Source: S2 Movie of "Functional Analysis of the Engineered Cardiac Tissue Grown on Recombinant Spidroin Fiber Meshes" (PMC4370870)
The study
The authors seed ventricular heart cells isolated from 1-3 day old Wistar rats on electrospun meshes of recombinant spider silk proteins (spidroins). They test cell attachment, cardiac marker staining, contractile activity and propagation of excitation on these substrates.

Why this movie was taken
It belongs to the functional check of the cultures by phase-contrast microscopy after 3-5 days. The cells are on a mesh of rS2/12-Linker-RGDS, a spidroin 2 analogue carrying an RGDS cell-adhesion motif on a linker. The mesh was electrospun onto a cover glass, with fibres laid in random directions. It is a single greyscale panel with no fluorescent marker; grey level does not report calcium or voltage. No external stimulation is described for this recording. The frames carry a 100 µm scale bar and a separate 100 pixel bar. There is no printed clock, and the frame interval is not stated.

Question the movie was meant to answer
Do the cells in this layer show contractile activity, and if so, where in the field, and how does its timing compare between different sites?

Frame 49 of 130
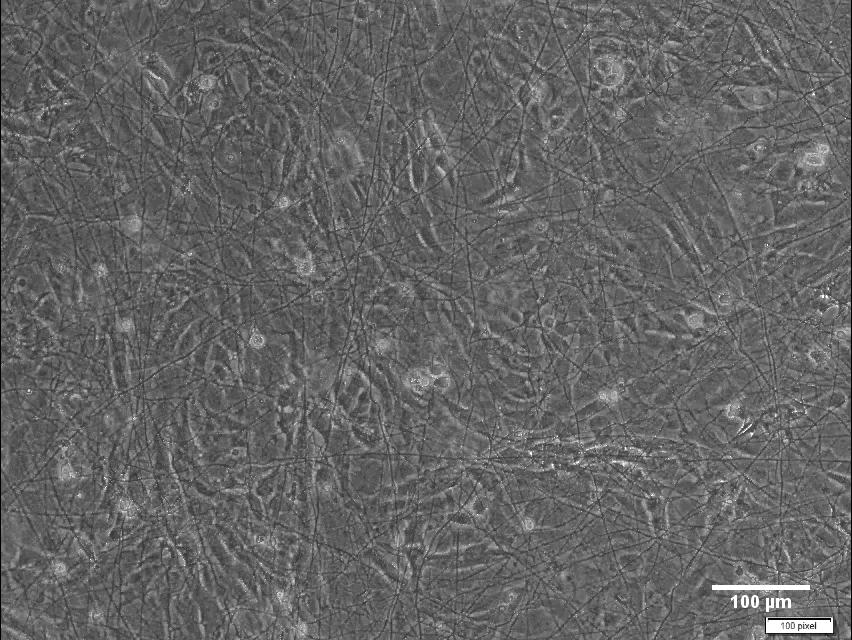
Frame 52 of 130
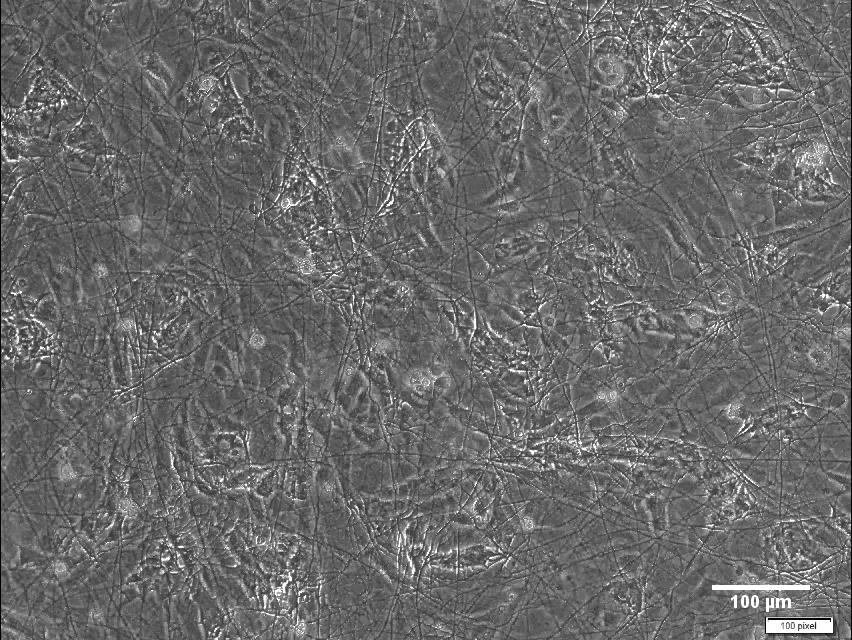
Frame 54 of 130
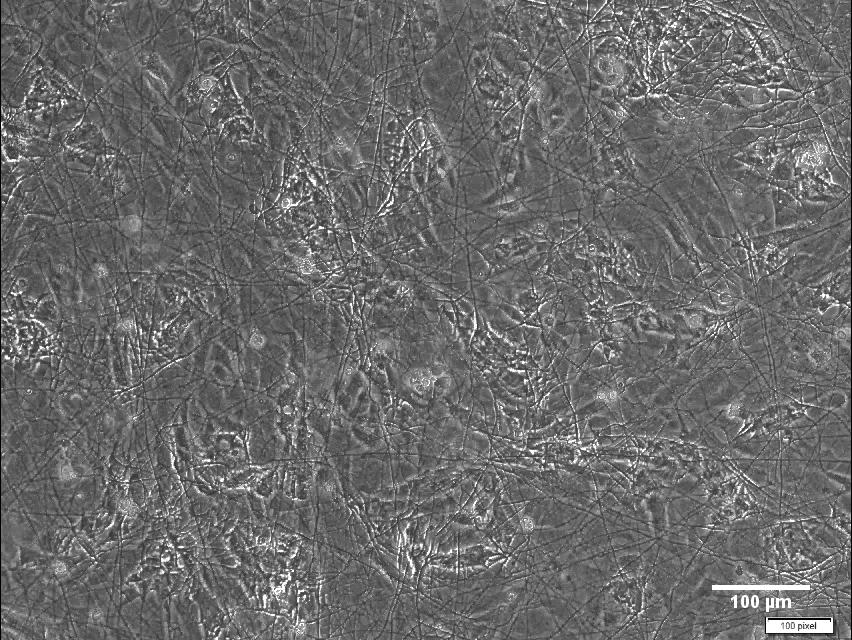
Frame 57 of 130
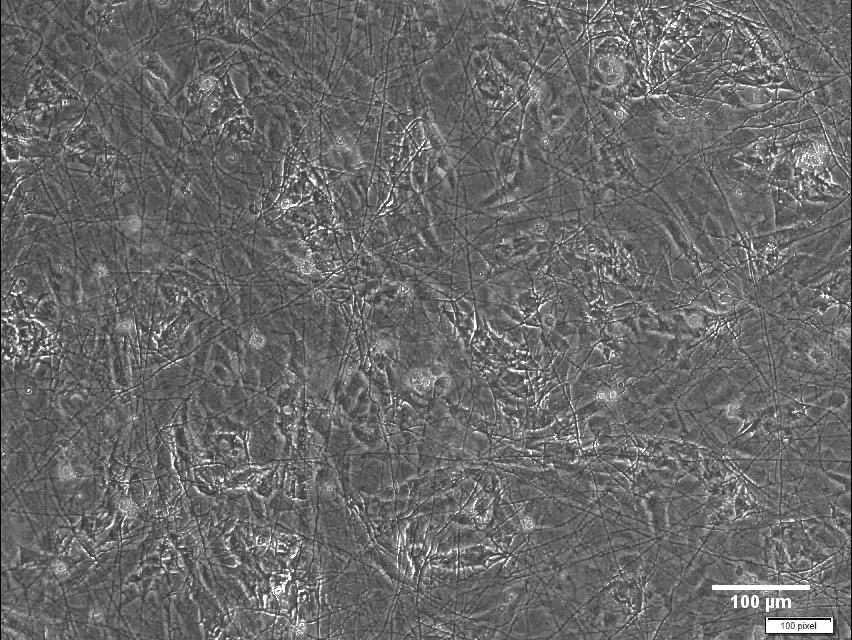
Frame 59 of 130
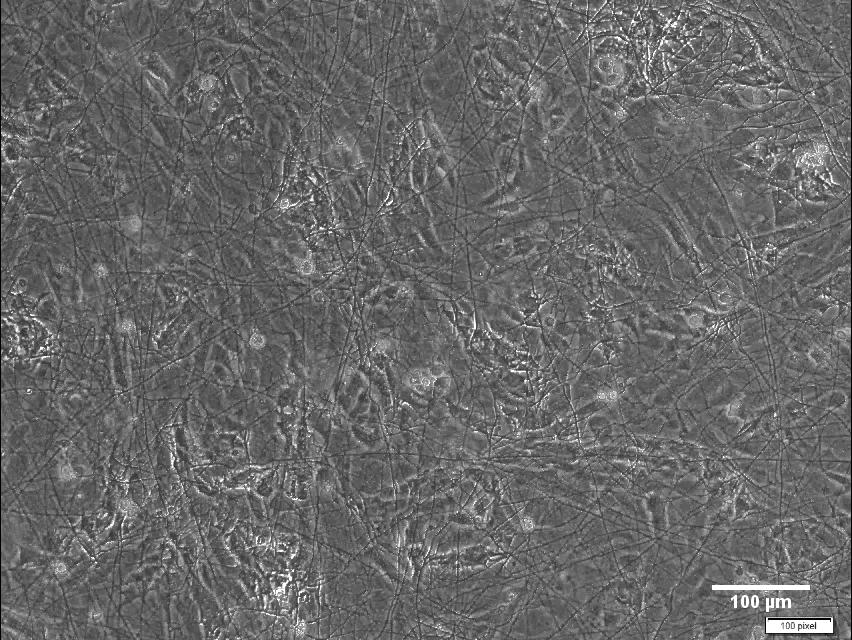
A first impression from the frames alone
A weaker bundle twitch is followed by a shared beat led by the bundle, while a stronger one is not. Seen in frames: the bundle twitches at 41-47 and the first shared beat begins at 49 in the bundle and nearby far-margin cells. The same spot gives a stronger, wider twitch at 85-94, yet no shared beat follows; the layer goes quiet and the next beat begins at the opposite upper corner at 108. Established knowledge: spontaneous calcium release can depolarise a myocyte through sodium-calcium exchange and, if enough cells join, trigger a propagated action potential; well-coupled resting neighbours can also drain that current. Inference: the bundle may sometimes reach the threshold for exciting the layer and sometimes fail, with tissue state mattering more than twitch size. A chance sequence is a strong alternative, since there is one example of each.

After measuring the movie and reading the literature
Bundle twitches do not reliably start shared beats
A bundle in a sheet of rat heart cells often twitches by itself between shared beats, but in two movies of the same spot four of five beats started from another side despite earlier bundle twitches, so the one apparent "trigger" is more likely chance, though it cannot be ruled out.

Tests that would settle cause (voltage or calcium mapping, blocking the exchanger, a wider view) cannot be run on these movies. What can be tested is whether bundle twitches predict where and when beats start. Over two movies they do not, with only five beats.

Between shared beats, small groups of cells in this layer twitch by themselves. The two bundle twitches that the first reader saw are real: they peak at frames 44 and 88-89 at one site, with the same deformation (r=0.85), far above noise. Beat 1 is first seen at 49 in the bundle and right-hand cells, beat 2 at 107 in the upper left. The later twitch is wider and longer, but hardly stronger at its peak (36% against 31% of a beat). The bundle twitches five times in S2, not twice, and many other local events occur.

The decisive comparison is S1, which registers onto S2 as the same field at twice the magnification (r=0.83, mirrored control 0.05). Its bundle twitches before each of three beats, at 25%, 18% and 42% of beat strength. Yet all three beats have the onset order of S2 beat 2 (rho 0.90-0.95), and none resembles S2 beat 1 (rho -0.20 to 0.01). So four of five beats start upper-left first and one does not, while all five have bundle twitches before them. The delay from twitch to beat is no shorter than random placement gives (p=0.74, n=5, low power). In S2 the twitch had fully relaxed one frame before beat 1.

Some measurements go the other way. The one odd beat did follow a bundle twitch, and if S1's frame interval is about 134 ms (inferred), its delay of 0.6 s is the shortest of the five. I first took the stronger early movement at the right margin as evidence for a front from outside. That fails a control: the margin is also ahead of the twitch site in beat 2 (48% against 19%), and after correcting for site the twitch site is as early as its right-hand neighbours and earlier than the margin. A bundle origin of the early right-side activity is therefore not excluded. S1's twitches also match the S2 templates only in part.

I put chance adjacency at about 75%, triggering at 15%, and a shared tissue state at 9%. Calcium release is inferred, not seen.

The paper calls the contractions synchronous and plots both beats in Fig 6. It does not discuss, in the passages read, local twitches or the changed onset order. Changing beat origin is known in neonatal rat monolayers (PMC4452796), and models predict that small unsynchronised releases fail (PMC9221049). What is left is one more example, on spidroin.

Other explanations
1. The twitch at 42-47 triggered the early right-side part of beat 1 (about 15%). For: same region, shortest of five delays, twitch site as early as any right-hand group after lag correction. Against: fully relaxed by 48; 0 of 3 S1 beats and not S2 beat 2 followed the bundle; no delay tendency (p=0.74).
2. A shared tissue state favours both local twitches and a right-side beat (about 9%). For: local events occur across the field between beats. Against: the most silent stretch (95-106) is followed by a beat too. Not separable with one such beat.
3. Artefact of drift, focus, splice or readout order (under 1%). Against: recurring local deformation (r=0.85), same bundle active in S1, and onset order that differs between beats.
4. Inside the best explanation: two fronts meeting, or one off-field wave arriving by two routes. Not separable.

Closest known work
PMC4452796 (opened at passages), the nearest: spontaneous neonatal rat monolayers have several initiation sites (1.3 on glass, 2.8 on PDMS) and the driving site changes between beats. Same: changing beat origin. Differs: dish-scale calcium mapping, no local twitches. Left as new: only that the same is seen on a spidroin mesh, in 1 of 5 beats, with local twitches between beats.
PMC9221049 (opened at passages): model; about 36-49 neighbouring myocytes must fire to excite a 2-D sheet, and unsynchronised activity fails. Differs: simulation.
PMC6062622 (one passage opened): synchronised diastolic calcium release can evoke a triggered action potential in multicellular muscle. Same mechanism as proposed. Differs: calcium overload; calcium and force measured.
PMC9842683 (abstract only): asynchronous contractions with calcium waves of about 118 um/s in permeabilised rat heart.

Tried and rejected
- My earlier argument that the right margin leads beat 1: withdrawn, since the same site bias appears in beat 2.
- Single reversed plane wave: fits less well than two plateaus.
- A 44-frame oscillator at the twitch site: no match at frames 1-6.
- Wave speed of local events: centroid shifts too small and noisy.
- Direction of the front inside the bundle in beat 1: flat, unresolved.
- S1 timing in seconds: frame interval not stated; about 134 ms is inferred from beat width (5.3 vs 8.6 frames).

